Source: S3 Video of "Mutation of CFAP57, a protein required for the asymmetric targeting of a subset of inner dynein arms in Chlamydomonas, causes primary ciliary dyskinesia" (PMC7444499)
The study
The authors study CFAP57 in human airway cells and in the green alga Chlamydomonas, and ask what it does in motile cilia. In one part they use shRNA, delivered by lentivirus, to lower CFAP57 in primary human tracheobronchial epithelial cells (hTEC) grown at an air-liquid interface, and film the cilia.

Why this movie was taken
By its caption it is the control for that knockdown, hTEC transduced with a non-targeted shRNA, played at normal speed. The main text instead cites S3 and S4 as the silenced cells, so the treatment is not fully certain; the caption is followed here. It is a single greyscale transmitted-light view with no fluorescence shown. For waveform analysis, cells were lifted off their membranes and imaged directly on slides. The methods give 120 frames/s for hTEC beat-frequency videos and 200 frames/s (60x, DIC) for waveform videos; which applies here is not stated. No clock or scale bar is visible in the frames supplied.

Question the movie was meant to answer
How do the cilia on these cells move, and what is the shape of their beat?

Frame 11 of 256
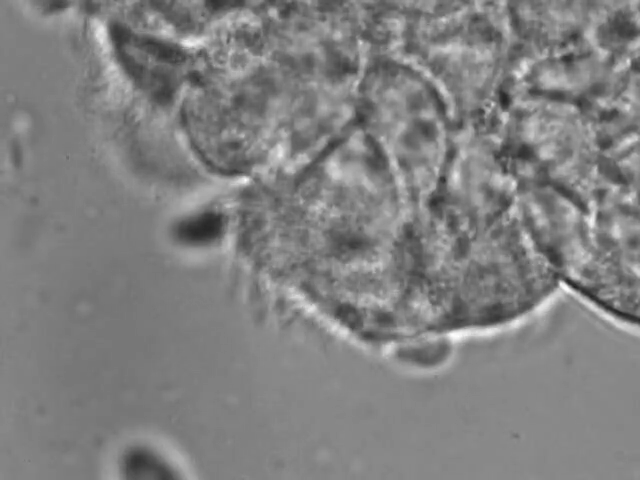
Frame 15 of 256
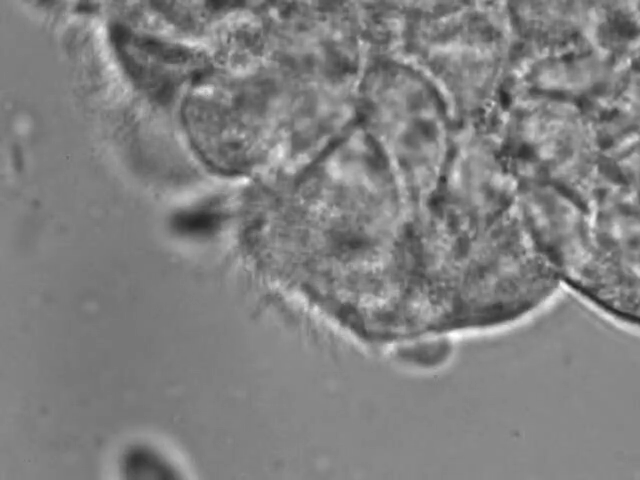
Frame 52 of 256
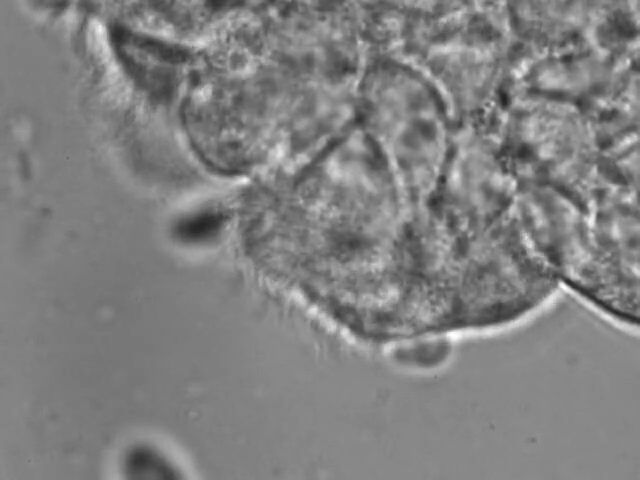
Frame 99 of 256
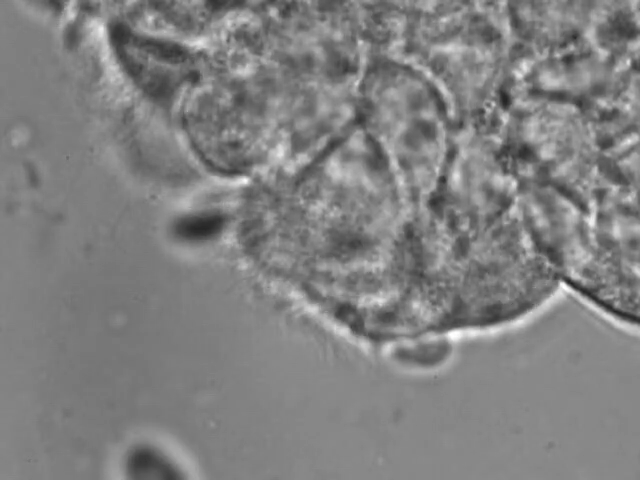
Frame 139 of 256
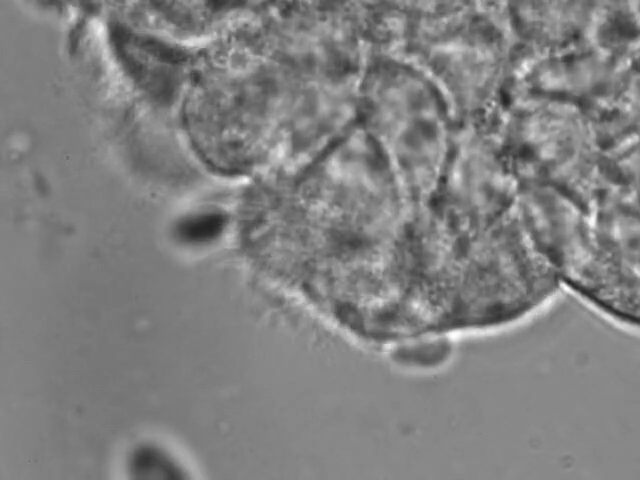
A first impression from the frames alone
Two stretches of one ciliated margin keep different beat rates and slip by more than two cycles. Frames: the bleb-side fringe repeats every 12.3 frames and the end nearer the dark body every 13.9, so they slip past each other instead of holding a fixed lag. Established: neighbouring airway cilia often coordinate through fluid coupling, and frequency patches matching single cells are known in other ciliated tissue. Inference: either a cell border lies between the two stretches, or the cilia near the body are slowed by its load. If both stretches lie on one cell, the split would be unusual, because those cilia share ATP, calcium and cytoplasm.

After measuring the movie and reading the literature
Adjacent stretches of airway cilia keep separate rates
Along one edge of one clump of human airway cells, two neighbouring stretches of cilia, each in step within itself, beat at rates about 12% apart and slide past each other by two full beats; different overlapping cells are the likeliest but untested reason.

What could not be tested comes first: no cell border is labelled or visible between the two stretches, and the dark body was not removed, so the cause is inferred. What is seen is one margin in one recording.

Human airway cells lifted from their membrane carry a fringe of cilia along the lower edge of this clump. The first reader said that the fringe near a dark attached body beats more slowly than the fringe near a bleb, and that the two slide past each other by more than two cycles. This holds. The body-side stretch repeats every 13.91 frames and the bleb-side stretch every 12.34, giving 16.83 and 19.05 beats over frames 10-245. Harmonics, unfiltered autocorrelation and outer pixels alone agree. The slip is 2.2 cycles and nearly straight, while two halves of either stretch slip by only 0.02-0.03. Eight of 11 tiles in the slow stretch and 8 of 9 in the fast one share their stretch's rate; the exceptions in the slow stretch run at 0.0764-0.0774 cycles per frame.

Loading by the dark body is a weak but living explanation. The tile nearest the body is not the slowest (though the body's own motion may leak in), the body swings at 0.0750, a rate of neither stretch, and cilia just as slow beat far from it. Only removal of the body would settle this.

The map points instead to a patchwork. Several patches with distinct rates lie around the lobe, and the fast patch extends inwards near where the sharp rim begins. I infer overlapping ciliated surfaces. Taking a cilium as 6-7 micrometres, an assumption, each stretch is about one airway cell wide. Against this, the change between stretches is gradual over about 55 px, and no membrane is seen. Two domains on one cell remain possible, at about 8%.

A different field, S5, also has rate zones, with a near two-fold step, but slip was not measured there. S1 and S2 are too short. Which recordings are silenced is contradictory, so nothing links this to CFAP57.

The paper's figure for this experiment, Fig 4, plots frequency by field; the other passages and figures examined do not report the patchwork. Frequency patches matching single cells are published for zebrafish nose, and airway cultures are known to coordinate over finite distances. What is left is one clean human example of a known pattern.

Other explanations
1. One cell with two internally locked rate domains (about 8%). For: A and B lie on one apparent lobe, no border seen, mixed transition. Against: inferred length, rim discontinuity, patchy map; zebrafish data show similar rates on one cell. Not excluded.
2. Dark body's load slows the nearby cilia (about 10%). For: the slower of the two stretches is the one next to it. Against: 8 of 11 A tiles share one rate out to arc 60 px, and the tile nearest the body is faster (0.0764), not slowest, although the body's own 0.0750 motion or halo may leak into that tile; the body moves at 0.0750, not A's 0.072; equally slow cilia (0.071) beat near (530,250), far from it. Not tested by removal.
3. Body halo or artefact produces the slow rate (under 2%). Against: different frequency, visible shafts, harmonics, outer-pixel control; the second encoding excludes only compression.
4. One rate plus phase noise (under 1%): checks.
5. shRNA effect: cannot be judged; caption and main text assign S3 oppositely, and no transduction marker is filmed.

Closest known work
Nearest: PMC9940908 (opened), zebrafish nose: beat frequency is heterogeneous but organised in stable patches, and a labelled cell's rate matches its patch better than the rest, 'suggesting that cilia on the same cell beat at a similar frequency'. Same: locally coherent patches with different rates. Differs: fish, intact tissue, labelled cells; here human cultured cells, lifted off, unlabelled, in profile. Left as new: only one human airway example with a measured 2.2-cycle slip.
PMC6467870 (opened): human airway cultures; finite coordination length and frequency distributions from cell-sized (9.3 micrometre) tiles; no slip between two named neighbours in the passages read.
PMC10394421 (opened): per-pixel frequency maps of airway cultures; the same readout.
PMC11870595 (opened): mouse ependyma; nNOS-knockout areas with no synchrony even within individual cells; relevant to the one-cell rival, but a mutant with slow, disordered beating.
PMC11444503 (opened): airway explants; a figure example lists several frequencies in one plot.
PMC9680496 (opened): review; search terms found nothing specific.
All were read as passages, not whole.

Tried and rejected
Single-pixel peak map was contaminated by harmonics, so harmonic-summed maps and pooled tiles were used. Stroboscopic averages at each period were too noisy to read. The phase trace for the mixed zone jumps because two rates overlap there, so it was not used; its rate estimates scatter from 0.0764 to 0.0826. Tiles in or near that zone also gave stray lines (0.0601 at arc 66). The cell-body patch meant as a static control shows a lag-12 correlation of 0.32, cause unknown (cilia above or below it, or shaking), so it failed as a null and within-stretch slips were used instead. S4 rejected as a replicate (same frames).

